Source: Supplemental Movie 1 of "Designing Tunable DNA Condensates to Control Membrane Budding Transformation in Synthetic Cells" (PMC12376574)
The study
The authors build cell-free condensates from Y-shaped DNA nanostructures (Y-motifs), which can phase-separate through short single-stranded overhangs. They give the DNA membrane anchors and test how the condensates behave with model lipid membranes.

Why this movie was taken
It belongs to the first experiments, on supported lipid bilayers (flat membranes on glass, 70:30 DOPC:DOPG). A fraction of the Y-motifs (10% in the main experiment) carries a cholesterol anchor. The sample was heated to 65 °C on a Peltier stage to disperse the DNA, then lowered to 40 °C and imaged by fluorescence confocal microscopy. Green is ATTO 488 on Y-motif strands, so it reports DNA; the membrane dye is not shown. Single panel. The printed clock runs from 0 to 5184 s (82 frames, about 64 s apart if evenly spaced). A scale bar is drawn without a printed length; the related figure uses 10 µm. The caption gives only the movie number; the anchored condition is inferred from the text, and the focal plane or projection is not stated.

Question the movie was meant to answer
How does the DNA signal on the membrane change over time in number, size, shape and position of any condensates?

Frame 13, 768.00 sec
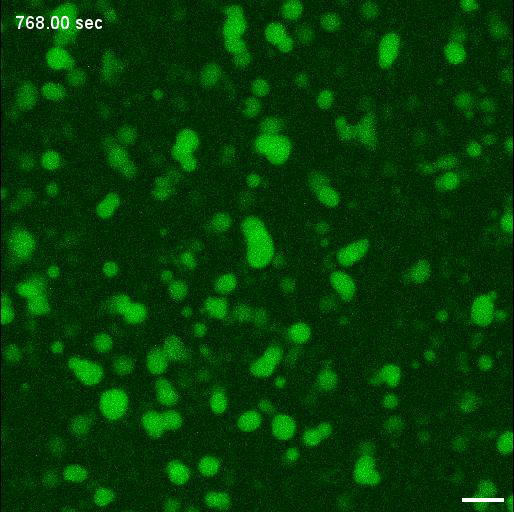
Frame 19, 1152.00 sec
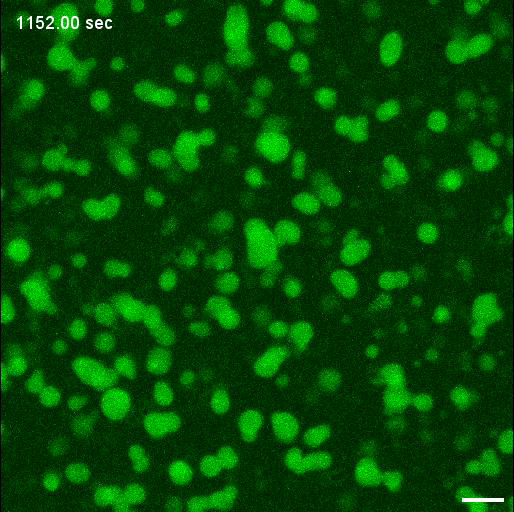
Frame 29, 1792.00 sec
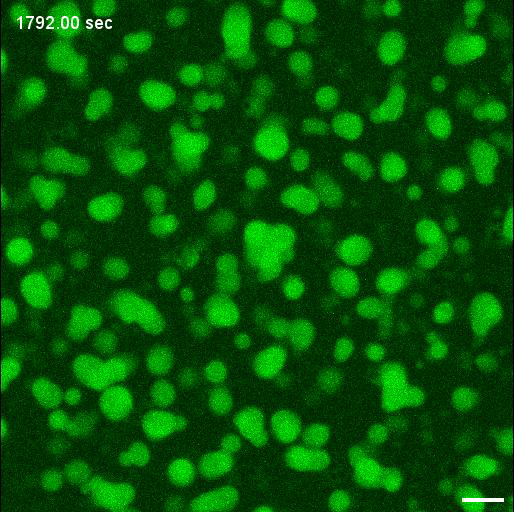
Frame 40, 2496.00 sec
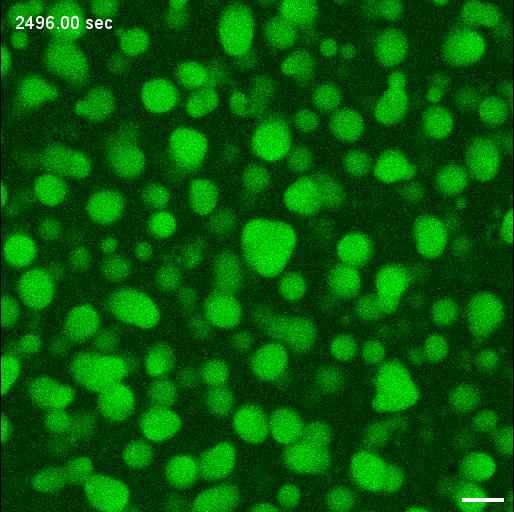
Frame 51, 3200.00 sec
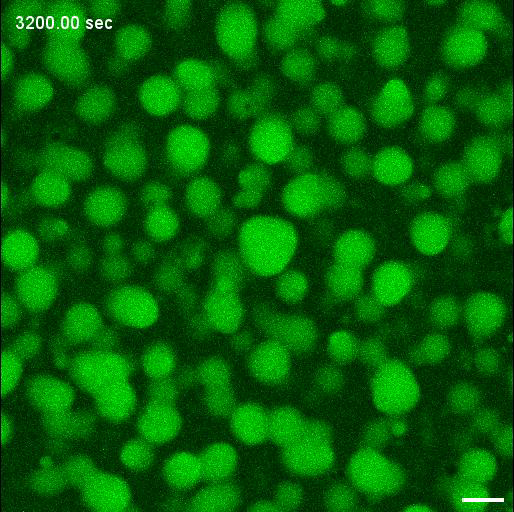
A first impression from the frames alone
Each condensate widens and dims in place after landing, as if the membrane-facing DNA keeps wetting outward. The frames show newcomers landing compact, crisp and bright, then becoming broader and fainter with fixed centres. Earlier notes put bodies without a visible merger at about 6 µm at 1152–1472 s and 10 µm at the end (if the bar is 10 µm). Up to about 2100 s the change follows each drop's own age, so old faint and new sharp drops coexist. Liquids with an affinity for a surface are known to spread on it. Inference: anchors gathering at the contact line, or DNA-lipid adhesion, lower the contact angle over tens of minutes, with uptake of free motifs possible. After roughly 3500 s nearly all rims soften together, so a late focus change could add to the effect.

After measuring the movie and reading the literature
Landed DNA drops flatten and spread on membrane
Liquid DNA drops, taken to carry cholesterol anchors, land on a flat membrane as compact beads and widen in place for up to an hour or more, which is the wetting behaviour that the source paper itself shows in side views and in a plot.

DNA drops, taken from the text to carry cholesterol anchors, land on a flat lipid membrane as compact bodies and then widen. The first reader inferred continuing wetting. Drop height and contact angle cannot be measured in this single green plane, no control movie could be opened, and anchors and lipids are not imaged, so the mechanism is untested here.

The widening is seen. All 23 drops followed from a dated arrival became wider, by a median factor of 1.65. Most gained material on the way: 15 had merger-like steps. The 8 without such steps all widened too, by the same median.

Whether the change follows drop age is less secure. In all 23 drops radius rose with age and not with the movie clock. Within the 8 step-free drops the same test no longer reached significance. At frames 36-48, young drops widened faster than old ones, but they were also smaller.

Dimming is mixed. Late arrivals dimmed in 7 of 8 cases as they widened, with contrast times area almost unchanged, as expected of a flattening drop. Only 1 of 7 early arrivals dimmed; the group brightened and gained about 1.6-fold in contrast times area. Edge softening over the whole movie followed the clock more than age. A focus change is unlikely to cause the widening, since simulated blur barely raises the half-maximum radius, a newcomer is sharp at frames 66-70, and one dark mark kept its width to frame 80. A second mark broadened, so focus, haze and bleaching may all add to the late softening.

The source paper settles the main point. It says drops fall on the bilayer, deform during wetting, enlarge their contact area through fusion and time-dependent wetting, and stay in place, citing this movie. Figure 1c shows tall beads turning into low caps over an hour, and Figure 1f plots wetted diameter from about 2 to 11 µm by 94 min. Figure 1b shows round drops without cholesterol and caps with it. Figure 2d,e shows spreading after a linker is switched on. The Figure S1 picture could not be opened.

What remains beyond the paper is a sorting by landing age and a rough signal budget, neither strong enough for a new claim. A theory of mobile membrane tethers (PMC13256346) makes anchor enrichment reasonable, and slow spreading of liquid drops is classical physics (PMC9718839). The reading is largely right and already published.

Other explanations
Focus change: about 10% as main cause of widening, about 40% as a contributor to softening after frame 45. For: late edge width follows the clock; one of two well-fitted dark spots broadened (sigma 2.0 to 2.9 px by frame 74, then fit failed). Against: the other kept 2.0-2.3 px from frame 38 to 80; a newcomer is sharp at frames 66-70; simulated blur of an 8 px disc raised half-maximum radius only 7.5 to 8.7 px while cutting contrast to 0.57. Two other spots gave unusable or neighbour-affected fits.
Growth by fusion or uptake: about 10% as the whole cause, near certain as a contributor. For: 15 of 23 drops have merger-like steps and early contrast x area rises 1.6-fold. Against: late arrivals widen while dimming at near-constant product.
Bleaching: about 10% as main cause of dimming. For: contrast falls with clock, and contrast x area falls late. Against: field mean rises from 43 to 105; bleaching does not widen drops.
Haze between crowded drops: likely contributor to late contrast loss and radius gain; background rises, and not separated by any test.

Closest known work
PMC12376574 (the source; opened) is nearest: same system and movie, spreading stated, shown and plotted. What is left is only age-aligned measurement and a rough signal budget. PMC9718839 (opened in part): viscous drop spreading in a phase-separated liquid, Tanner's law; no membrane or anchors. PMC13256346 (opened in part): theory of mobile membrane tethers that enrich in condensates and alter wetting; cites the source; simulation. PMC11926106 (abstract only): lipid packing and cholesterol content change condensate wetting of membranes. PMC11919390 (abstract only): Ddx4N condensates partly dry on membranes, with a warning on optical aberrations.

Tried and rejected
Disc-times-blur fits hit bounds and traded background against width. Automatic newcomer search gave 181 candidates, few clean. A sector radius with empty central bins was replaced. Dark spots as focus marks gave one stable and one broadening fit of four. Restricting to step-free drops left 8, too few to separate age from clock. Movies 2, 3 and 4 were refused. Six literature searches returned no other report of cholesterol-DNA drops spreading on flat bilayers.

